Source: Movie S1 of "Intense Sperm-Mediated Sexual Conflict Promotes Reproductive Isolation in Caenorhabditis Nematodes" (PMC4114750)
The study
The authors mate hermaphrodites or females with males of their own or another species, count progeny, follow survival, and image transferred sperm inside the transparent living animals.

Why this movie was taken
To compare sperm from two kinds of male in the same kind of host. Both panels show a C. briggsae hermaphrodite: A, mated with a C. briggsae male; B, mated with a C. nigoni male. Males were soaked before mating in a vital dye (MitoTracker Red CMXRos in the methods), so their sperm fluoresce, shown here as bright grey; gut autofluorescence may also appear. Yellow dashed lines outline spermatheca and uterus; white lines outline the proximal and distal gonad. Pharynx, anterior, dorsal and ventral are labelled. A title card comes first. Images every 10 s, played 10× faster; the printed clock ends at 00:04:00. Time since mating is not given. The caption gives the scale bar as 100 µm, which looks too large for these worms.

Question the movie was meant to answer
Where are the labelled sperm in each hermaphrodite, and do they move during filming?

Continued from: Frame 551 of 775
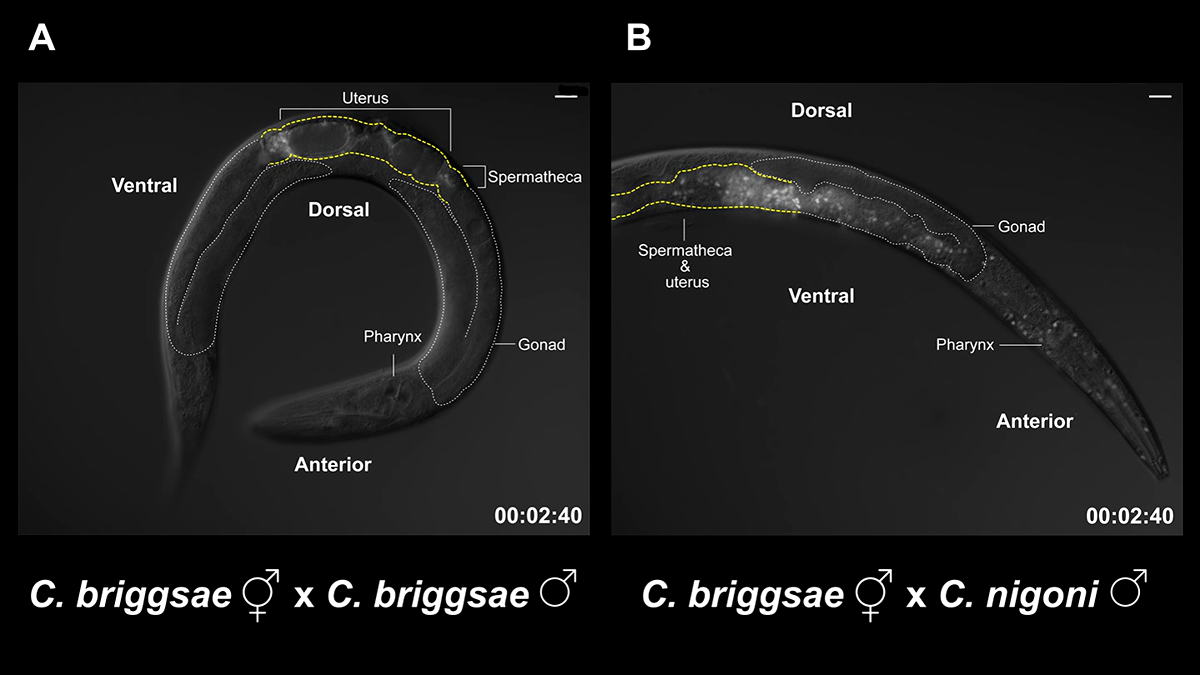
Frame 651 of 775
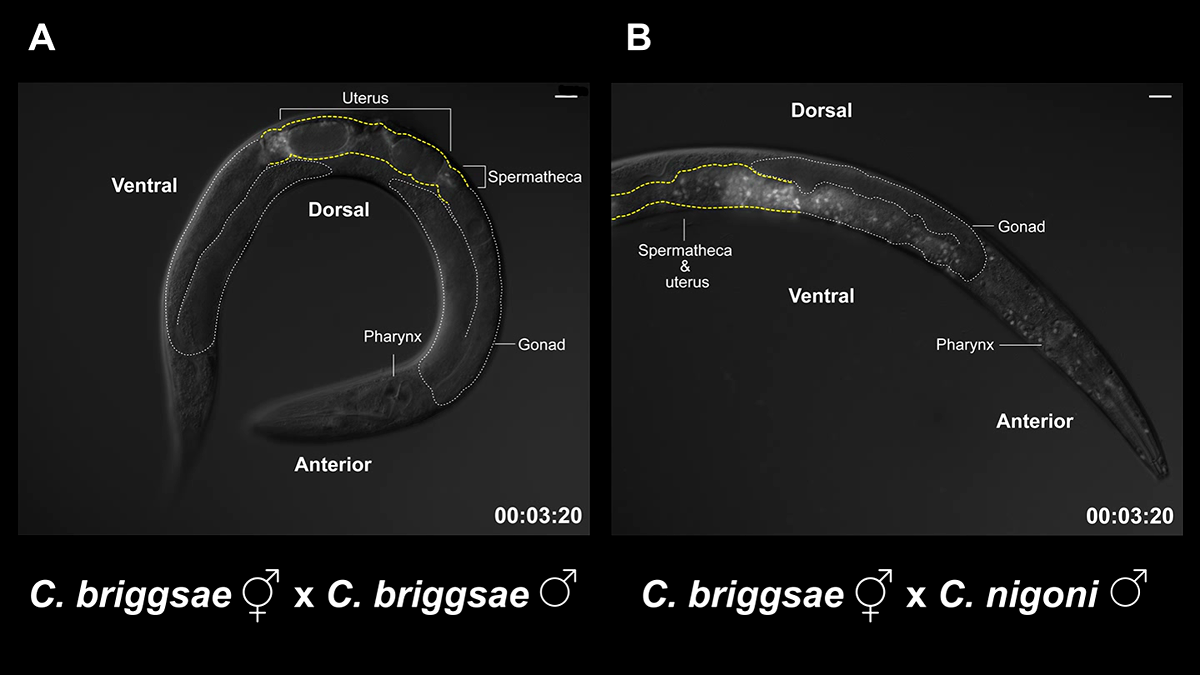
In B, a C. nigoni sperm passes from within the outline of the host's gonad to the outside, the nearest this recording comes to showing escape. The MitoTracker-labelled cell that had reached the anterior edge of the bend at 2:40 lies just beyond the outline at 2:50, touching the stationary sperm there, then slides dorsally along the outside of the bend, shrinking and blurring out of focus by 3:20. The stationary neighbour does not move, so this is the cell's own travel. It fits a sperm squeezing through the gonad's sheath and basement membrane, which such sperm are reported to do [PMC4114837]; a sperm crawling over the gonad's outer surface would look the same in one plane. Inside, the foremost sperm of the proximal arm advance about another 10 µm into the bend.

Behind the pharynx, sperm keep a loose ventral row of about the same number, while others near the bulb blur as they leave focus. Continued movement suggests that some sperm stay alive and activated in foreign tissue; retained dye alone would not show this.

In A, conspecific sperm remain at the ends of the uterus, the posterior cluster almost unchanged and the anterior one shifting slightly. The panels differ in location and mobility, but free crawling speeds cannot be compared.

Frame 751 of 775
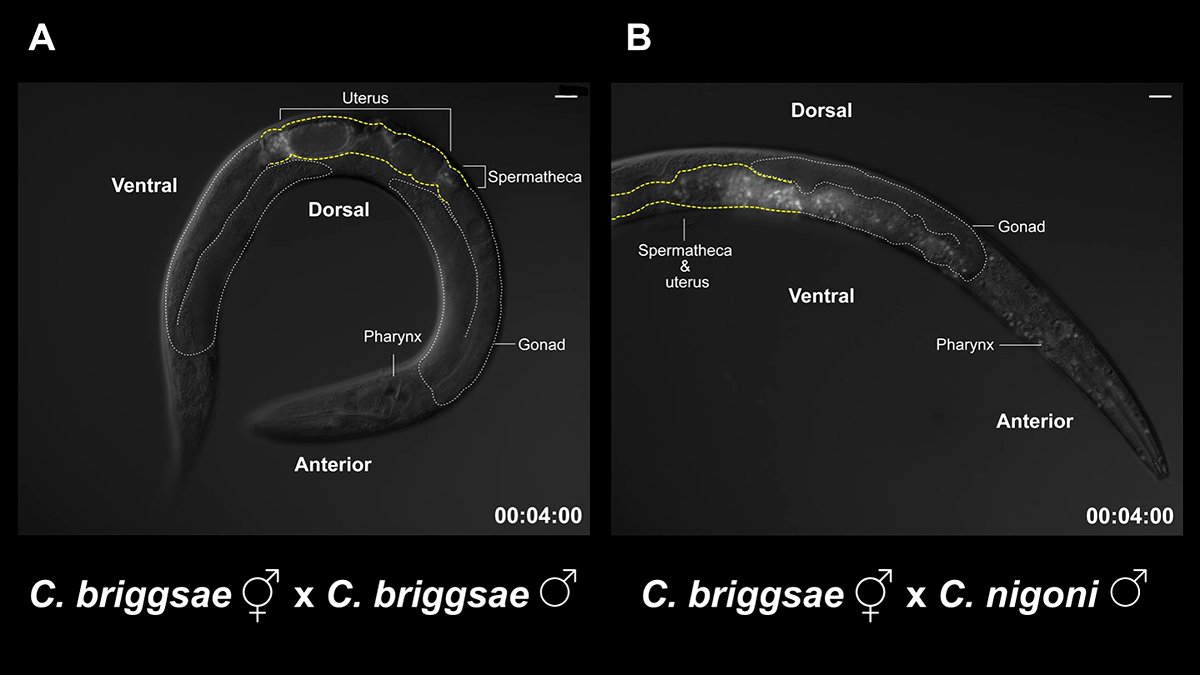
In B, the C. nigoni sperm are still crawling at the end of the recording, and the host's boundary stays breached. Over these 40 s one MitoTracker-labelled sperm at the pharyngeal bulb moves about 11 µm forward past it and stops beside a sperm that has kept its place just ahead of the bulb. Inside the gonad bend the foremost sperm gain about another 9 µm. At the spermatheca-gonad border, one bright cell holds its place while neighbours change pattern, so the packed mass is not a frozen plug, though tilting and focus changes could contribute. The mass keeps its sharp edge toward the uterus, showing no retreat into the normal tract, and its fading is more likely bleaching than departure, since conspecific sperm fade similarly.

In A, conspecific sperm remain at the uterine ends, beside eggs whose labelled rims have not moved.

The movie therefore shows ectopic C. nigoni sperm crawling individually, in different directions, past stationary ones. How they first escaped remains open, apart from one sperm that crossed the gonad outline in projection. Sperm filling the oocytes' space could plausibly impair ovulation and damage tissue, but neither is shown here.

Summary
The spermatheca normally stores sperm and fertilises oocytes arriving from the gonad; in *C. elegans*, oocyte-derived prostaglandins help guide sperm there. In A, conspecific MitoTracker-labelled sperm stayed clustered at the ends of the uterus, at or near the spermathecae, with weaker label around the eggs, from 0:10 to 4:00. Embryos and a file of oocytes show that this hermaphrodite had been ovulating and fertilising eggs.

In B, *C. nigoni* sperm had passed the spermatheca before fluorescence imaging began. At 0:10 they packed its gonad-facing side, extended through the proximal gonad to the bend, and lay around the pharynx and near the nose. Over the next four minutes single sperm travelled many sperm widths past stationary neighbours: one from near the gonad bend to the group behind the pharynx (0:10–1:20), one the opposite way along the ventral margin of the gonad (0:10–1:40), one toward the nose (from about 0:50), and one past the pharyngeal bulb (3:20–4:00). Their speeds were roughly 15–25 µm per minute, taking an egg as about 50 µm. Foremost sperm in the proximal gonad also crept into the bend. This fits amoeboid crawling driven by major sperm protein: individuals persist, but the population shares no heading. One sperm crossed the gonad outline at 2:40–2:50. Label dimmed by about a fifth in both animals, probably by bleaching.

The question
Location is answered clearly for these two animals. Conspecific sperm lie in the spermatheca-uterus region, whereas *C. nigoni* sperm also occupy the proximal gonad and head (frame 177, 0:10; still at frame 751, 4:00).

Movement is answered for B: *C. nigoni* sperm move individually throughout (frames 177–751), in opposite directions beside sperm that stay fixed, which excludes body movement and makes bulk flow unlikely. In A, the posterior cluster is almost unchanged and the anterior one shifts slightly, so net movement is minimal. The anatomical image appears to be one still reused throughout, so it cannot itself show stillness; stationary sperm and the labelled rims of the eggs do. The crossing at the bend suggests escape, but one focal plane cannot separate passage through the wall from crawling over it. The tracked sperm exceed the 8.6 µm per minute reported for *C. elegans* sperm in the uterus [PMC3561059], yet the movie offers no free conspecific sperm for comparison. One animal per cross cannot show how often this happens.

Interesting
1. A sperm crosses the area of the gonad bend, reaches its edge at 2:40, lies outside at 2:50 beside a stationary sperm, then slides dorsally out of focus. I am confident of the path in projection, not of a breach. Test: fast three-dimensional imaging with a labelled gonadal sheath and basement membrane.

2. The distal gonad arm stays nearly free of sperm although they fill the proximal arm to the bend. The packed distal germ line may obstruct them, or they may not have had time; their slow advance into the bend favours the latter weakly. I am confident of the pattern in this plane, not the cause. Test: three-dimensional imaging at successive hours after mating.

3. The sperm mass has a sharp, unmoving uterine edge, with mostly unlabelled granular material and a few labelled sperm beyond it. That material could be self sperm, unlabelled male sperm, or failed oocytes; it may block return. Confidence is low. Test: DNA staining with sperm and eggshell markers.

4. Mobile and stationary *C. nigoni* sperm coexist in the head. Some may be exhausted, unactivated or wedged in tissue. Uneven mobility is well supported; its cause is unknown. Test: fast three-dimensional tracking with a major sperm protein marker and a viability dye, comparing the same sperm in *C. nigoni* females.

